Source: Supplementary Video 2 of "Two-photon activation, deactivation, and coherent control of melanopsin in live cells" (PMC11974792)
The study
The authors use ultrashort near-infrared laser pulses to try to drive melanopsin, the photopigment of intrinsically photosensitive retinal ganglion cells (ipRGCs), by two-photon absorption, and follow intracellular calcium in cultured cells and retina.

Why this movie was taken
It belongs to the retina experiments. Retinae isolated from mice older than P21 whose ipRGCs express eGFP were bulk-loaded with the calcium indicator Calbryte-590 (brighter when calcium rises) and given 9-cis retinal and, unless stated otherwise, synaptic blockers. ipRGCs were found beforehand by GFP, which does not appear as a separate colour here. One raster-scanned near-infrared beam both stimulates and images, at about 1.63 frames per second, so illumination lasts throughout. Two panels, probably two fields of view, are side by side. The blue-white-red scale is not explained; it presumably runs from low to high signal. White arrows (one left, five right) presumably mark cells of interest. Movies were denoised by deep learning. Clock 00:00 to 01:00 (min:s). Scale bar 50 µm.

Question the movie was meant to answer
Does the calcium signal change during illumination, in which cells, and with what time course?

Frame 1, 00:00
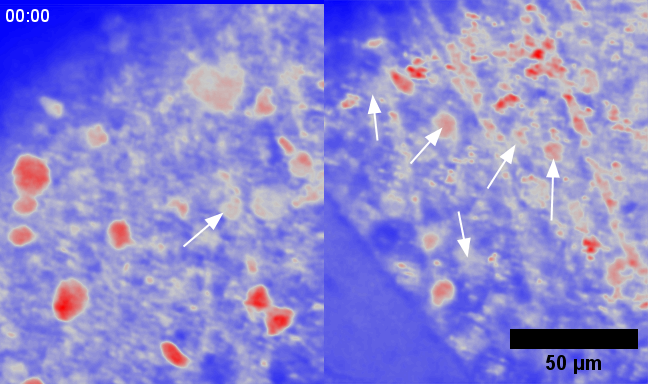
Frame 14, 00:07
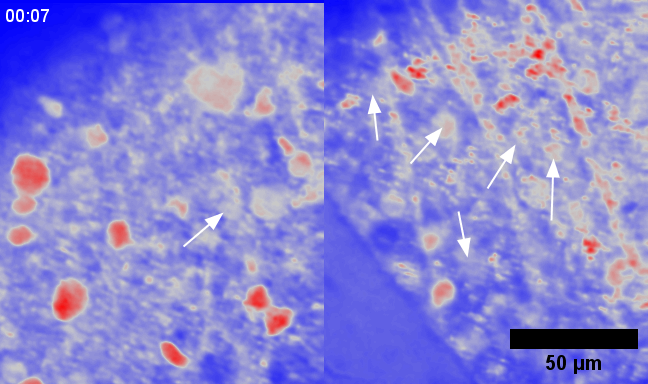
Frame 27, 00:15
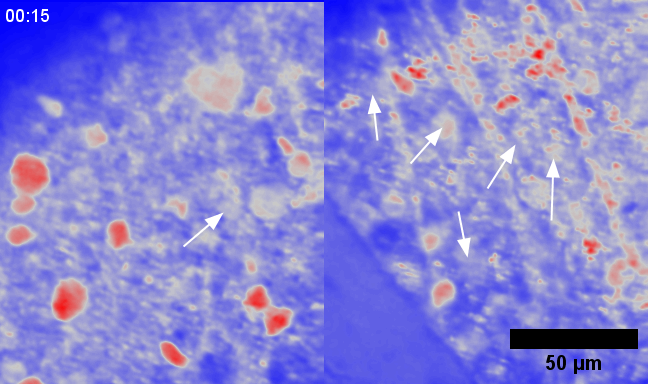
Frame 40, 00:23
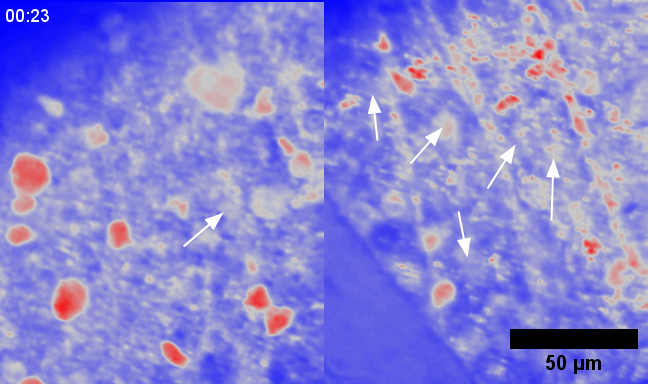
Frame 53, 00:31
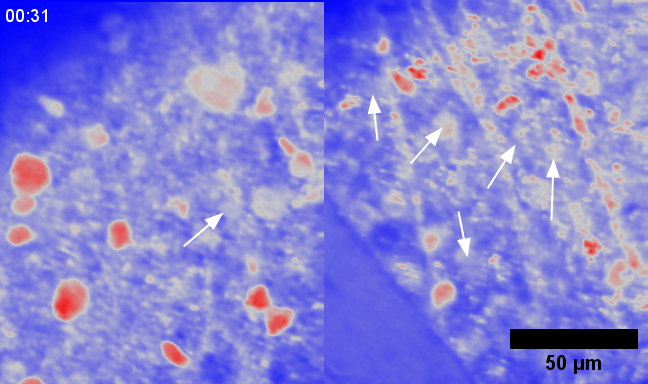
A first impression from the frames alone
Marked cells selectively lose Calbryte-590 signal from the first frame of a constant beam. Frames: all six marked cells are brightest at 00:00 and lose roughly 10-20% of displayed signal by about 20 s, most of it early, while neuropil loses about 2% and strong unmarked somata hardly change. Both fields share this timing. Knowledge: melanopsin firing usually takes about two seconds to start and lasts through long light steps, so a signal already at maximum in frame 1 and falling is not the expected form. Inference: a response faster than one frame, or evoked by earlier search light, may be decaying through adaptation, depolarisation block or calcium-channel inactivation. Bleaching of eGFP leaking into the channel is a serious rival, because it would also be confined to these cells. Strong somata may be dye-saturated or damaged and are a weak control for bleaching.

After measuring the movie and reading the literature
Marked retinal cells dim selectively as scanning continues
Six of six marked retinal cells lose calcium-dye signal early in a constant infrared scan, faster than their neighbours; the paper already reports this fall, and it is more likely a calcium change than fading of a label, but no test here shows that the light-sensing pigment melanopsin causes it.

The decisive controls are missing: no unloaded GFP cells, dark gaps, melanopsin-null ipRGCs, raw frames or pre-light baseline. What follows concerns what is seen; cause is untested.

Six of six marked somata in two fields dim while a near-infrared beam scans. After inverting the colour scale and repeating the measurement in the greyscale version of the same recording, they have lost 12-18% by frame 34, their surroundings 2.5-6%. No random soma-sized region among 1,500 per field matches any marked cell in that field. Two qualifications count against the first reader. Timing is not shared: R1 and R3 fall slowly. And selectivity fades: by the end unmarked structures lose up to about 10%, R1 is unremarkable (262 of 1,500 regions lose as much), and only R2 and R3 exceed every random region in raw loss.

The source paper reports the fall, plotting four of the five right-field cells and the left one. It is not new. Its pooled end values differ between active and inactive cells but overlap widely (Fig. 5H).

On the rivals, eGFP bleaching fits poorly: the two cells with the largest falls by frame 34 show no visible green, and two faintly green unmarked somata hold steady. R4 brightens again under the same beam, also in the paper's trace. One cell in Supplementary Fig. 15 falls at similar pace at 20-50 mW, though at 5-10 mW noise hides any fall. Against this, four of six cells show no clear recovery, so bleaching of some label could contribute in them. I put a calcium fall at about 60%. Adaptation and depolarisation block are established in ipRGCs, but nothing here chooses between them or shows that melanopsin is involved.

The latency argument does not stand. The paper shows a small rise at about 0.6-1.2 s in undenoised traces of this field, absent from the movie; that rise is near the noise, so neither a sub-frame response nor the paper's immediate rise is firmly shown. The clock is doubtful too: one late rise falls near 110 s in Fig. 5F but at a displayed 55 s here, which suggests that times are halved. The falling phase, compared by eye-read points, did not confirm this.

What is left is small: late rises in two of six cells, one plotted without comment and one unplotted. A moving object does not explain R1's rise, but spontaneous activity might.

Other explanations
1. eGFP bleaching in the red channel, about 13%. For: R2, R5 and the left cell are green and never clearly rise; no unloaded control. Against: R3 and R4, not visibly green, fall most; two faintly GFP-positive unmarked somata (matched by position) lose 0.8% or gain 2.3%. A figure composite could hide dim GFP.
2. Calbryte bleaching or leakage peculiar to these cells, about 15%. For: falls without recovery in 4 of 6; slow fall in unmarked cells too. Against: equally bright unmarked somata lose 2.5% or less by frame 34; R4 recovers.
3. Beam effect on calcium not using melanopsin (heating, two-photon stress), about 6%. Marked cells without visible GFP, and possible marking of cells because they fell, leave this open.
4. Drift or focus, about 3%. In-plane drift no more than about 0.1 px right, up to 0.4 px left; axial drift was not measured, but losses are confined to somata.
5. Denoising or display, about 3%. The fall is in the paper's traces; the first frames may be altered.

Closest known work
PMC11974792 (source, opened) is nearest: same cells, same fall, read as decay of a two-photon-evoked melanopsin response. Left as new: only the uncommented late rises (2 of 6 cells) and cautions about clock, first frames and end-of-movie selectivity. It cites Caval-Holme et al. for rise then decay of Calbryte-590 in ipRGCs under visible light; not found in two searches, not opened.
PMC3146487 (opened in part): light raises calcium in isolated ipRGCs, about 90% through L-type channels; differs in visible light and a pre-light baseline.
PMC8134526 (opened in part): M1 ipRGCs enter depolarisation block; no calcium.
PMC4467020 (opened in part): ipRGCs desensitise under continuous light; electrical recording.
PMC10712949, PMC8648817: search openings only.

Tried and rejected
In-plane drift. Colour-scale compression. Saturated cells as the only controls. A common time course. Selectivity lasting to the end: fails for R1 and is weak for R4, R5. Moving object as cause of R1's rise (not supported). Deciding the clock from the falling phase (slightly favoured the displayed clock). media-2 as an independent repeat (same recording).

